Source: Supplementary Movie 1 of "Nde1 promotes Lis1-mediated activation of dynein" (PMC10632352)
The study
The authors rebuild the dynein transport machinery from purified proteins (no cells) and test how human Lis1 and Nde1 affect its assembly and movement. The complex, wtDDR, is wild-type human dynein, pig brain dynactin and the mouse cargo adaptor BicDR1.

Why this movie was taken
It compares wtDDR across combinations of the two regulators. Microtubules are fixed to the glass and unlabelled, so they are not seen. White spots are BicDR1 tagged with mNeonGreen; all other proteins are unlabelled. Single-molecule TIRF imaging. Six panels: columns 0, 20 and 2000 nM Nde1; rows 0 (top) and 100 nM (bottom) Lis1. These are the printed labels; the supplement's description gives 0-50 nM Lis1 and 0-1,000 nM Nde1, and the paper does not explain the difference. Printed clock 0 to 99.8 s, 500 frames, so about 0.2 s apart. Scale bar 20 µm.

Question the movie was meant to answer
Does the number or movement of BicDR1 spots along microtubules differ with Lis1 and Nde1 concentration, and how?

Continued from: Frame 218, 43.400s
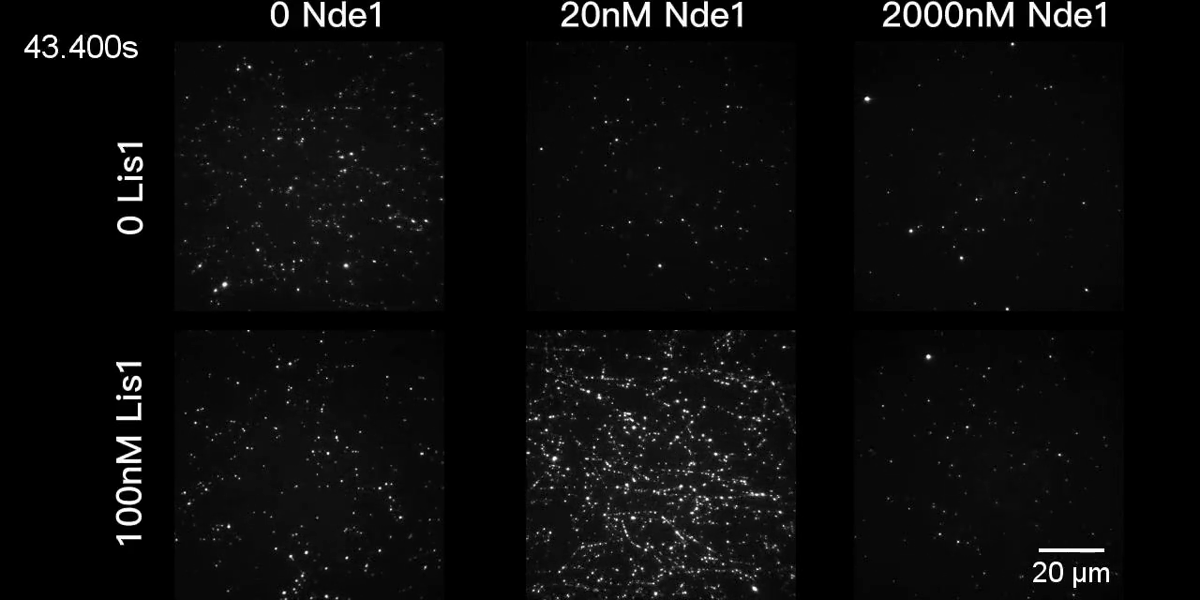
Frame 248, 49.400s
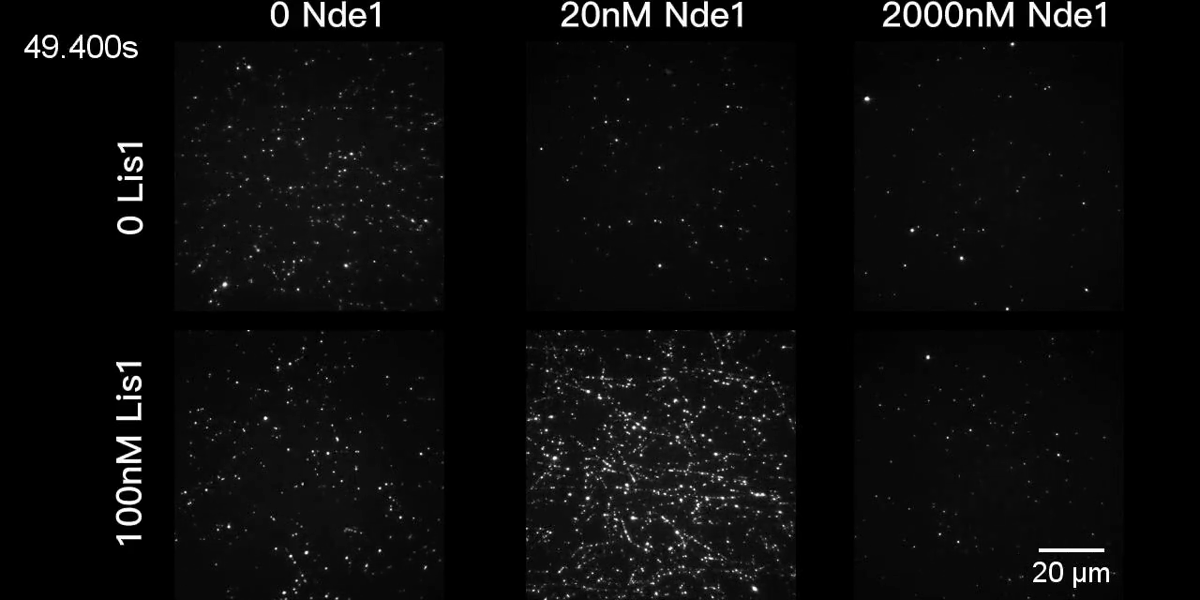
The oblique microtubule near the right edge again gains traffic in the Lis1 plus 20 nM Nde1 mixture. A second complex walking at about 1 µm/s enters at the field edge near 46 s and heads inward, the same way as the earlier ones, and BicDR1 on the track peaks near 48 s, about a third above its level at 45 s. Slower complexes have been on this track throughout, so this is a fluctuation in continuing one-way flow, with no need for a burst of cooperative landing. Horizontal rows stay loaded.

With Lis1 alone, the long-running complex reaches a bright, fixed BicDR1 spot at about 46 s after some 18 µm and stops there, probably at the microtubule's minus end, where complexes can be held after arriving. Another lands behind it on the same track near 49 s. Some of the fixed spots are therefore probably complexes that have finished walking. With 2000 nM Nde1 plus Lis1, the brightest BicDR1 spot dims at the end of the interval without moving, consistent with partial bleaching or loss from a stuck cluster of several molecules.

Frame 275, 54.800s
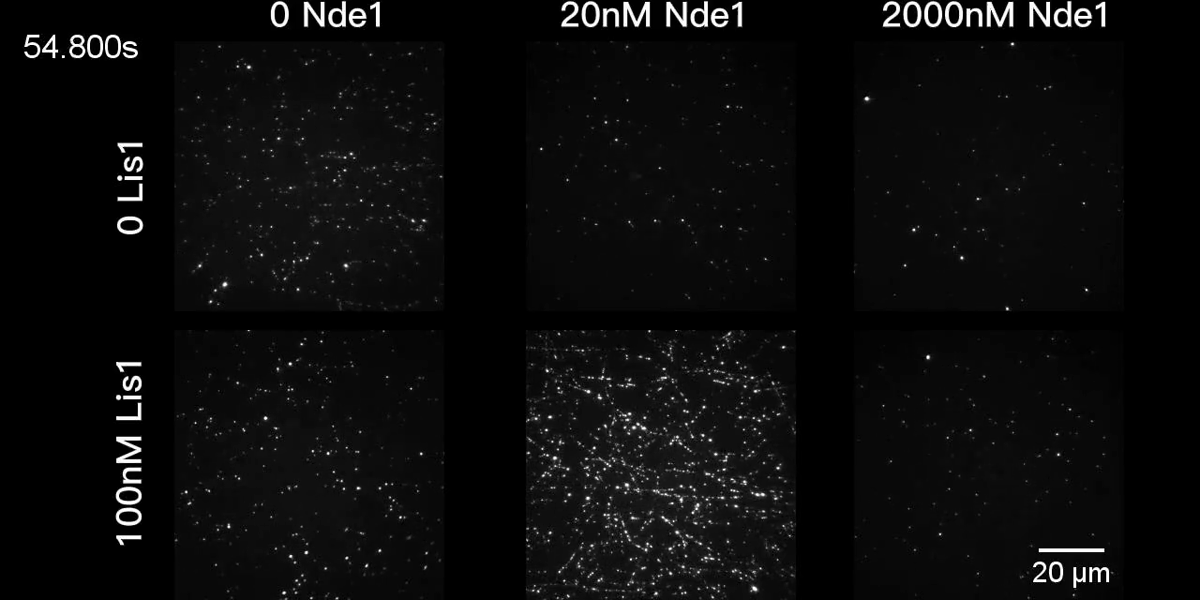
Complexes in the Lis1 plus 20 nM Nde1 mixture keep walking nearly a minute in, and occupancy stays high. In the upper middle of the field one BicDR1 spot covers more than 4 µm at about 1.1 µm/s, and the right-edge complex continues inward at about 1 µm/s. A horizontal row at the upper left also fills in, and rows through the middle change their spacing. New arrivals probably still match losses, so bleaching has not visibly drained the bound population.

With Lis1 alone, two BicDR1 spots now walk one behind the other along the microtubule used by the earlier long run, in the same direction and at nearly the same speed, about 0.8 to 0.9 µm/s. Reuse of one path in one direction confirms that these are motors following a fixed polarity. With 20 nM Nde1 alone, the brightest BicDR1 spot in the lower half disappears at about 50 s, within a second, and is not replaced; so abrupt a loss suits release of a cluster better than gradual bleaching. With 2000 nM Nde1 plus Lis1, the brightest spot flickers up and down in place, so its dimming is weak evidence for molecular loss.

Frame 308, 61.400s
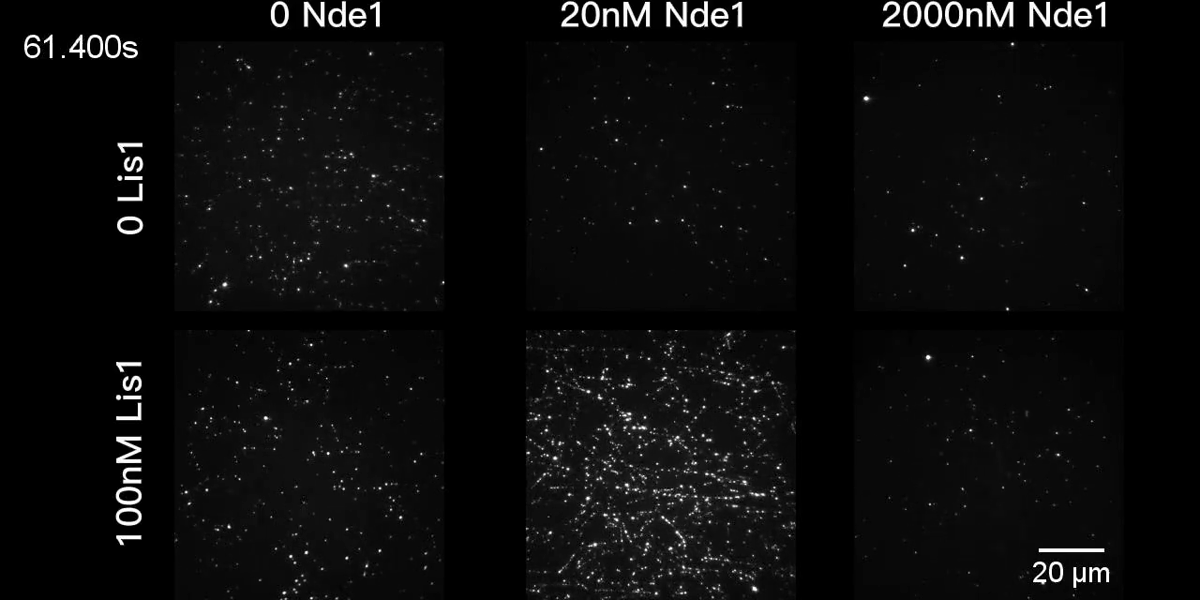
Walking and held complexes occupy different parts of the same microtubule in the Lis1 plus 20 nM Nde1 mixture. On the long oblique track below the centre, BicDR1 spots walk toward its upper end, and a bright, closely beaded, curved line roughly 11 µm long sits around that end with almost no change in brightness over these 6 s. It probably marks complexes that have arrived and are held, so its load stays constant while the complexes feeding it come and go. Elsewhere walking continues; one spot right of centre covers about 4.4 µm at close to 1.5 µm/s.

With Lis1 alone, the leader of the pair reaches the fixed spot where the earlier run ended. With neither regulator, the upper-right complex finishes a run of more than 17 µm. With 2000 nM Nde1 plus Lis1, a spot near the bottom of the field begins a steady run at about 57 s, so even this mixture contains active complexes. With 20 nM Nde1 alone, a very bright BicDR1 spot is present in the lower half from about 56.2 to 57.6 s only; so brief a visit suggests a cluster touching the surface and releasing.

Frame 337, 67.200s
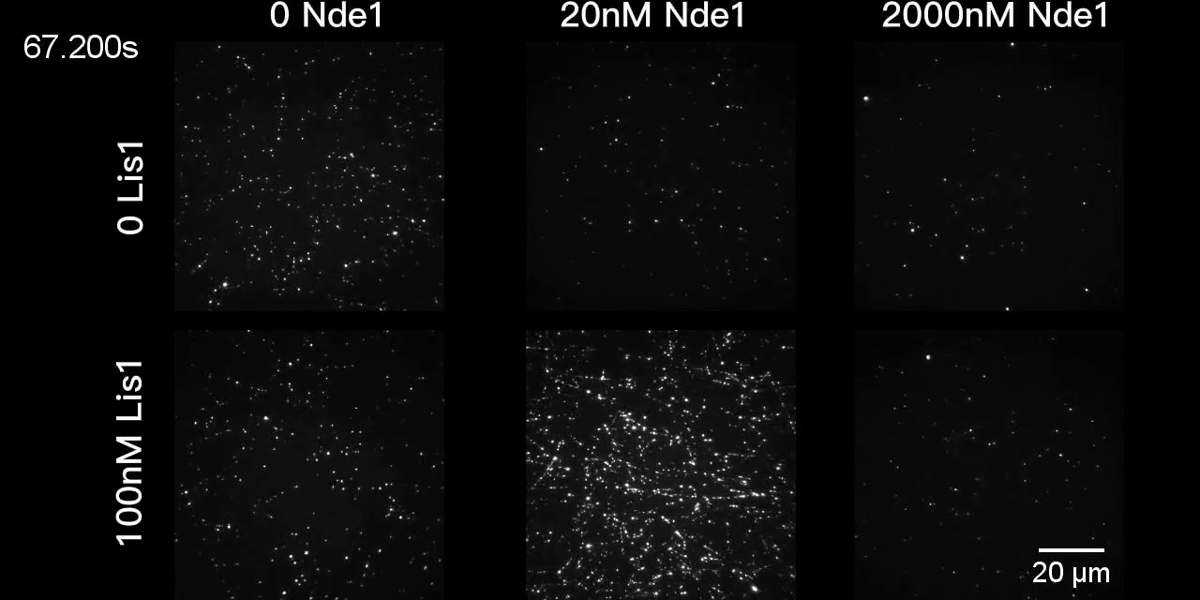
The held population in the Lis1 plus 20 nM Nde1 mixture is stable while walkers pass through. The curved line below the centre keeps nearly all its BicDR1 over this interval, which supports complexes being retained at that end of the track; complexes continue to approach it from the far end. At the upper left another spot walks about 3.5 µm at 0.9 µm/s along a horizontal row, and total occupancy stays high.

With Lis1 alone, the second complex of the pair reaches the same fixed spot near 66 s, after about 13 µm at 0.8 µm/s. Complexes from three successive runs have now stopped at one place, which fits a microtubule end better than random sticking to glass. With 2000 nM Nde1 plus Lis1, the complex near the bottom keeps walking at about 0.6 µm/s, a few micrometres further. Active complexes thus persist at high Nde1 but remain few. With 20 nM Nde1 alone, one of the brighter BicDR1 spots is lost, while a few weak spots appear in a loose line at the lower right, perhaps rare binding along one microtubule.

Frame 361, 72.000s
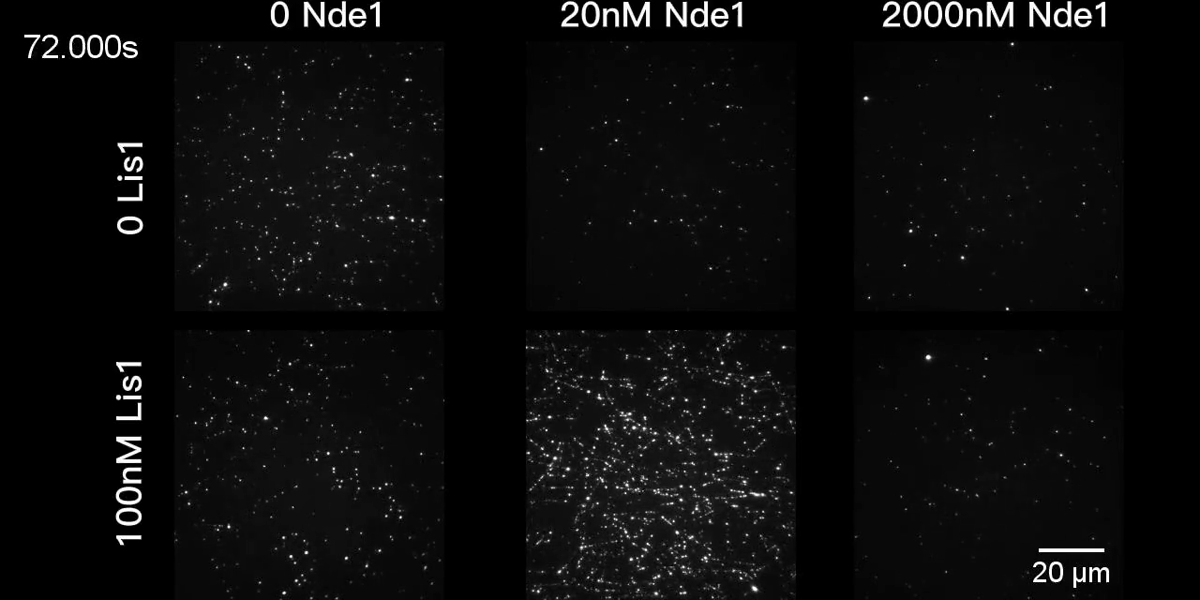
Complexes in the Lis1 plus 20 nM Nde1 mixture keep reusing the same tracks in the same direction while occupancy stays high. Below and right of centre a BicDR1 spot walks about 3 µm at 1.1 µm/s along the path that carried a similar run from 41 s, again toward the middle of the field. On the oblique track at the upper left, complexes continue to stream toward the centre. A steep chain also becomes visible at the lower left, where spots move down toward a bright, held one at the lower end of their track.

With 2000 nM Nde1 plus Lis1, the complex near the bottom has now walked nearly 10 µm at about 0.6 µm/s without leaving its microtubule, so high Nde1 does not prevent long runs once a complex has assembled. With 2000 nM Nde1 and no Lis1, one near the centre creeps at about 0.3 µm/s. The brightest spot at 2000 nM Nde1 plus Lis1 still fluctuates without moving, consistent with a stuck cluster. With 20 nM Nde1 alone, the loose line of weak spots at the lower right is mostly gone, so any binding there was brief.

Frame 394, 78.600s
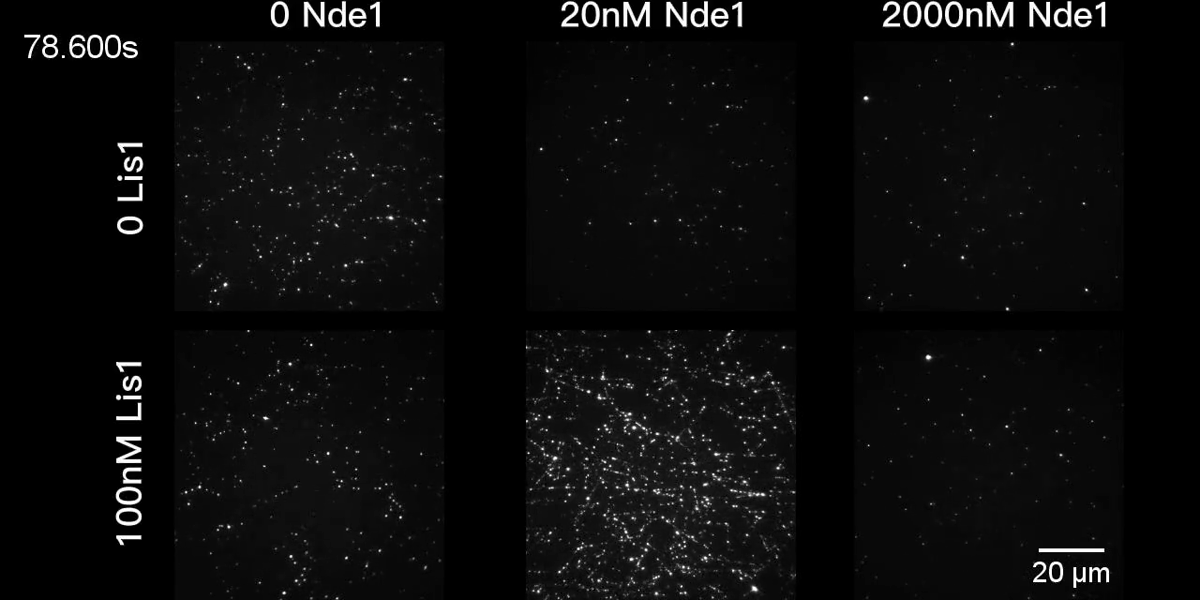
In the Lis1 plus 20 nM Nde1 mixture, one-way traffic continues on many microtubules and occupancy stays far above every other mixture. Near the right edge, BicDR1 on the oblique track rises by about half between 74 and 78 s as several complexes move inward together, the direction used there since the start. The upper-left track also stays fed toward the centre. Bright spots in the central rows hold position, so a held population coexists with this turnover.

Active complexes are easiest to follow where they are few. With 2000 nM Nde1 plus Lis1, one BicDR1 spot lands above the centre at about 72 s, jitters in place for several seconds and then starts to walk, while another farther along the same microtubule moves the same way at about 1.3 µm/s. Landing therefore need not lead to walking at once; the delay might reflect a complex still completing its assembly or its second contact, though the movie cannot show this. With 2000 nM Nde1 and no Lis1, one of the brightest spots at the lower left is lost at about 78 s, by release or bleaching, so not all bright spots there are permanently stuck.

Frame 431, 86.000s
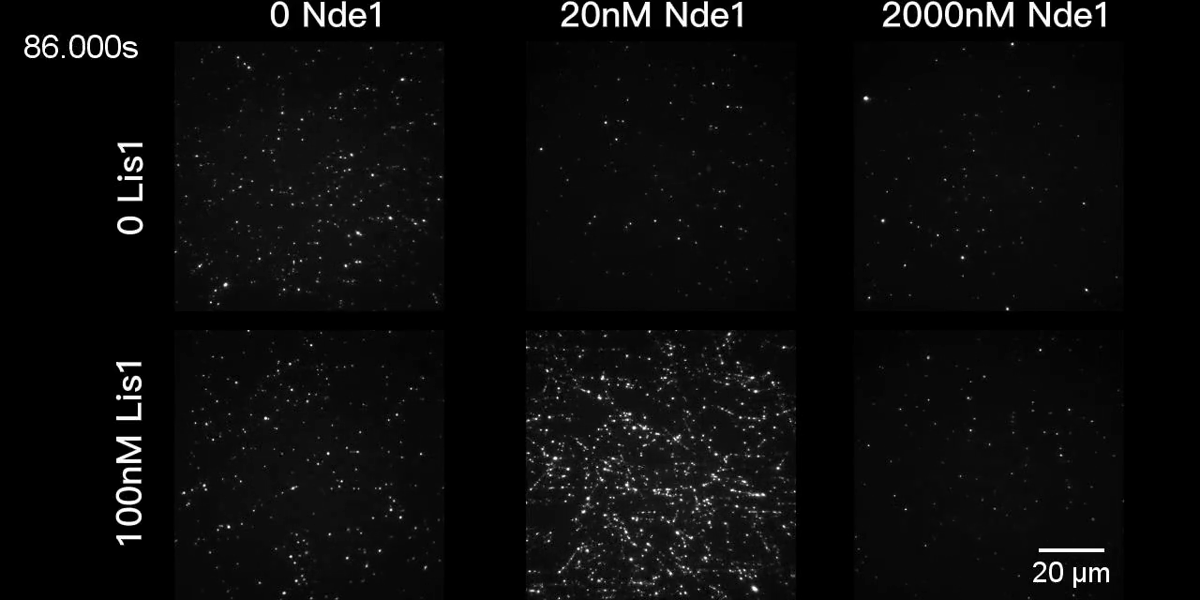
Traffic shifts to other microtubules in the Lis1 plus 20 nM Nde1 mixture while occupancy remains high late in the recording. On the steep track at the lower left, BicDR1 increases by about half to form a nearly continuous chain, with complexes walking toward its lower end, where a bright spot is held. Near the right edge the oblique line thins somewhat, and a separate complex walks on a neighbouring steep track at about 0.9 µm/s. Central rows remain loaded, with many spots held in place.

With 2000 nM Nde1 plus Lis1, the complex above the centre that paused after landing now walks steadily at about 0.5 µm/s. The long-fixed brightest spot in the same field drops to half or less between about 80 and 81 s, which suits loss of part of a cluster, although its past flickering means it could recover. With 2000 nM Nde1 and no Lis1, a BicDR1 spot in the lower half covers over 4 µm at about 0.9 µm/s, and a bright one appears near the left edge at about 82 s and stays nearby. Binding is still rare there, but some of it leads to walking.

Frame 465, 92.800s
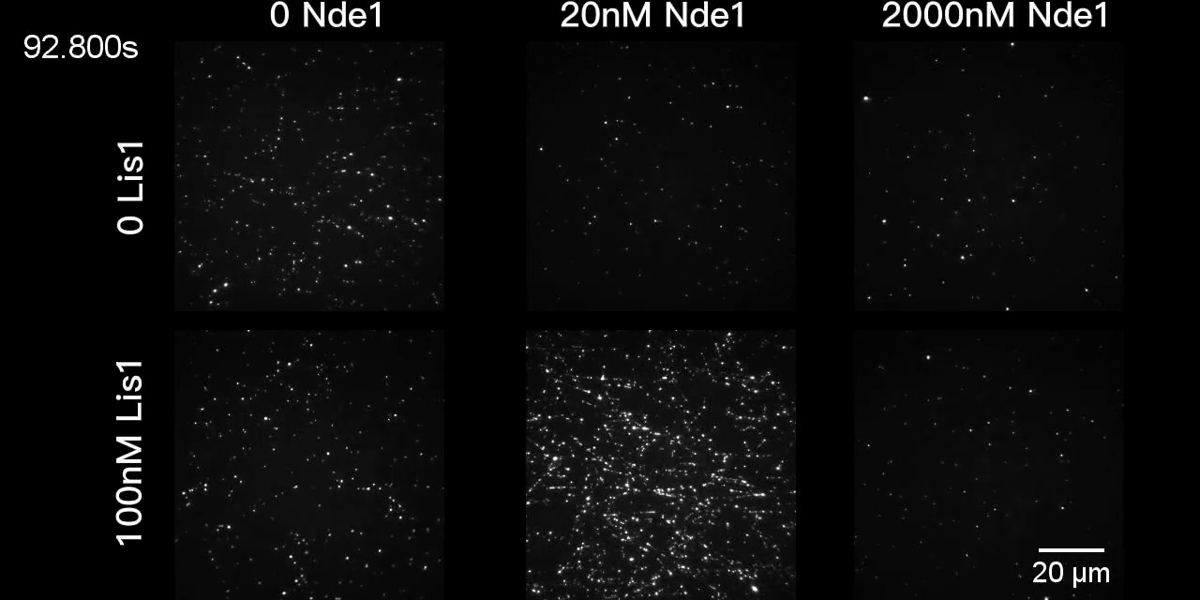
Complexes still walk in every mixture after 90 s, and the Lis1 plus 20 nM Nde1 mixture keeps by far the most. There, the steep lower-left chain loses roughly a quarter of its BicDR1 but stays in use, and central horizontal rows stay loaded with altered spacing. Arrivals probably still offset walking off, release and bleaching, alongside complexes held in place.

With Lis1 alone, one complex in the left half runs about 5 µm at 1.4 µm/s, and another follows the microtubule used by the earlier long runs, in the same direction. With 2000 nM Nde1 and no Lis1, a spot in the upper right begins walking at about 1.3 µm/s near 90 s while another near the centre moves at about 0.5 µm/s, so Lis1 is not required for fast walking. With 2000 nM Nde1 plus Lis1, the brightest spot brightens only briefly around 86 to 90 s and then falls back to less than half its earlier level, so a fluctuating cluster that has lost part of its BicDR1 fits best. Another spot there appears near 89 s and is gone within about a second, consistent with brief, rare binding.

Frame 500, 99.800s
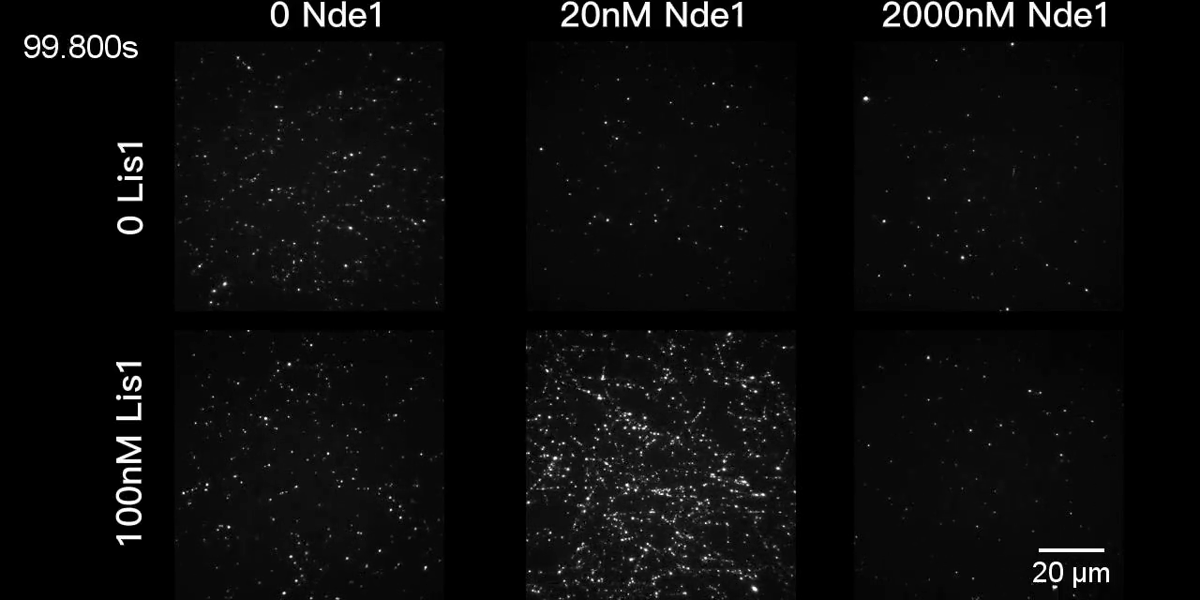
Assembled complexes in the Lis1 plus 20 nM Nde1 mixture are still walking as recording ends; BicDR1 spot number has fallen by only a few percent in 100 s, so arrivals have probably matched walking off, release and bleaching. With 2000 nM Nde1 and no Lis1, the upper-right walker continues at about 1.3 µm/s, and very bright BicDR1 spots touch down near 98.6 s and are gone by 99.8 s, which suits passing clusters. The bound number in this mixture has risen by about half since the start but is still far below the dense one. With neither regulator, spot number is unchanged while spots dim, probably by bleaching.

Overall, directed runs of at least 2 µm number about 390 with Lis1 plus 20 nM Nde1, about 70 with Lis1 alone or neither regulator, and 13 to 31 in the other three mixtures. Median speeds are about 0.5, 0.7 and 0.3 µm/s in the first three, so Lis1 and low Nde1 together raise the number of walkers without giving the fastest ones. That points to assembly. Competition with p150 is a plausible but untested cause for the loss at high Nde1.

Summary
Dynein needs dynactin and an adaptor, here BicDR1, to become a processive motor. In other work, Lis1 favours dynein's open form, and Nde1 can bring Lis1 to dynein but competes with dynactin's p150 for the intermediate chain (PMC10511499, PMC10248797). From 0 to 99.8 s, BicDR1 occupancy is by far the highest with Lis1 plus 20 nM Nde1: about 760 spots, against 300 with neither regulator, 230 with Lis1 alone and 65–110 in the other three mixtures. Complexes visibly walk in every mixture. In the dense one, each microtubule carries one-way traffic at about 0.2 to 1.5 µm/s, and bright BicDR1 is held at the end the walkers approach, probably the minus end. One complex near the right edge covers some 15 µm between 27 and 43 s; with Lis1 alone another walks about 18 µm between 22 and 46 s. Loading of single tracks rises and falls by a third to a half around a sustained flow (left edge 33–43 s, lower left 78–92 s), and total spot number falls only a few percent.

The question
The movie answers most of it. Lis1 with 20 nM Nde1 gives the most spots and, in 100 s, about 390 directed runs of at least 2 µm; neither regulator gives 72, Lis1 alone 70, 20 nM Nde1 alone 17, and 2000 nM Nde1 13 without and 31 with Lis1. The dense mixture is probably undercounted, because crowding breaks up runs. So Lis1 alone does not raise the number here, low Nde1 helps only with Lis1, and 2000 nM Nde1 removes the gain. Speed changes less than number: median 0.3 µm/s with neither regulator, 0.7 with Lis1 alone, 0.5 with both, and fast runs above 1 µm/s occur in all six. Faster movement with Lis1 agrees with other work using BICD2N (PMC5413349). This supports more complexes assembling as the main effect. Each mixture is one field with unlabelled microtubules, so track density is uncontrolled, and speeds of the rare walkers rest on few runs. The disputed concentration labels leave the exact doses uncertain.

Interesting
1. Walkers stop where bright BicDR1 is already held: three runs with Lis1 alone end at one spot (46, 61 and 66 s), and several dense tracks look the same. I think many fixed spots are complexes retained at minus ends, with glass-stuck BicDR1 making up the rest. Polarity-marked microtubules and a field without microtubules would test it.

2. Without Lis1, 20 nM Nde1 gives about a third of the spots and a quarter of the runs seen without Nde1, yet one complex still walks 8.5 µm at 1.4 µm/s (26–32 s). Nde1 might hinder dynactin recruitment even at low dose while leaving assembled complexes active. I am moderately sure of the difference, unsure of the cause. In another movie of this study, with Lis1 present, wild-type Nde1 nearly doubles BicDR1 spots while mutants that cannot bind dynein or Lis1 give little or no gain, so the benefit needs both contacts. The same mutants without Lis1, in replicate fields, would test the inhibition.

3. With 2000 nM Nde1 plus Lis1, a complex lands at 72 s, jitters for about 6 s, then walks over 12 µm. The pause might be a step in activation, or a chance obstacle. Two-colour imaging of dynein and BicDR1 would show whether a second dynein joins before walking starts.

